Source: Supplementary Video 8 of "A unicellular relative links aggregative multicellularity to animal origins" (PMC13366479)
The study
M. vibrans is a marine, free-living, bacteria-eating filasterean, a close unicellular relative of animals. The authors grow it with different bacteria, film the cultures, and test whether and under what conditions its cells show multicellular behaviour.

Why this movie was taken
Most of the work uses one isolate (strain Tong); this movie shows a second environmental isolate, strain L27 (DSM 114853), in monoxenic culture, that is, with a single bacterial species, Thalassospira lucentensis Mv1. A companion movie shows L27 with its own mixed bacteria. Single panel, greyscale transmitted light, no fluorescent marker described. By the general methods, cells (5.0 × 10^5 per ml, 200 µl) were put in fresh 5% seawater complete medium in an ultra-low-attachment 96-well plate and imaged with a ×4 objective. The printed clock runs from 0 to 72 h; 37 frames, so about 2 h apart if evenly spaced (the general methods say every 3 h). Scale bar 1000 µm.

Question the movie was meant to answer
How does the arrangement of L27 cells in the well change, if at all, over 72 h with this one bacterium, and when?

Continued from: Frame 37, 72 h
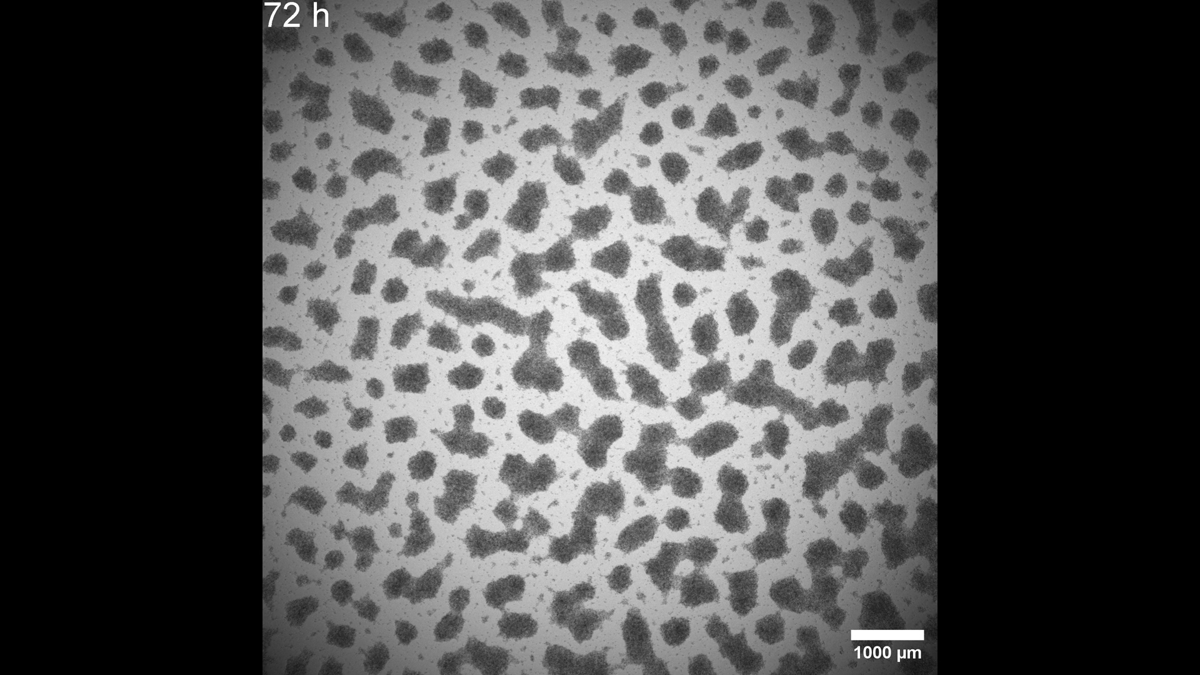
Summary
Strain L27 cells, grown on one bacterium, go from a dispersed population to separate multicellular aggregates. At 0–6 h they lie scattered as specks, probably tiny clumps, that become two to three times denser, most likely by settling. From 6 to 14 h these lose contrast without gathering, perhaps as bacteria cloud the medium. Distinct small clumps appear in two zones by 16 h and throughout the well by 18 h. By 26 h they are fewer and larger and the gaps between them clear, so cells and clumps are joining locally, probably through their arms.

From 26 to 56 h aggregates both fuse and grow. Their number falls by about two thirds, but the area they cover doubles, and aggregates that touch no neighbour enlarge too: by half or more to 36 h, about 30% to 46 h and 14% to 56 h. Division fed by the bacteria is the likely source. Aggregates mostly keep their places and bridge narrow gaps; some notches fill within about 10 h, while other waists and long bands persist. Growth and fusion stop at 56–66 h, and by 72 h the aggregates have contracted by nearly a tenth in area, with more specks between them.

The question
L27 cells do change arrangement, from dispersed to aggregated. The frames at 0 and 6 h show scattered cells or tiny clumps; those at 16–18 h bracket the first visible aggregation; 26, 36 and 46 h show coarsening and growth; 56–72 h show a plateau, then slight shrinkage, of persistent aggregates.

The movie answers clearly that arrangement changes, and dates it to within a few hours; the exact onset is less certain because contrast drifted between 6 and 16 h. It answers how only partly: fusion and enlargement are visible, but single cells and divisions are not. In companion movies, strain Tong still forms clumps when aphidicolin blocks division, but the clumps hardly enlarge, which suggests that gathering needs no division and later growth does. L27 with its own mixed bacteria also aggregates, with clumps visible by about 10 h and later shrinking into thin strands, so Thalassospira is not the only bacterial setting that permits aggregation. No bacterium-free comparison shows what triggers it.

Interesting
1. Crowding precedes aggregation by about 14 h, and clumps first appear in two zones. Cells may need a threshold of a bacterial product, starvation or a change in their own adhesion. The delay is fairly certain; the zones are less so because focus is uneven, although Tong also starts on one side and fills the well within about an hour. Test by adding spent bacterial medium, or by varying cell density and prey separately.

2. Aggregates enlarge until about 56 h, stop, and then contract without moving. Growth may follow the bacterial supply, and contraction starvation or active tightening. The area changes are well supported; the causes are guesses. Test by counting cells and bacteria over time, adding prey at 56 h, and treating L27 with aphidicolin after aggregation.

3. Specks between aggregates halve from 36 to 46 h, then roughly double by 72 h. Capture of stragglers may give way to shedding. Confidence is moderate: the rise begins while the image is softening, but late sharpening exaggerates it. Test by mixing two labelled populations and following exchange, and by checking whether the specks are L27 or bacterial clumps.

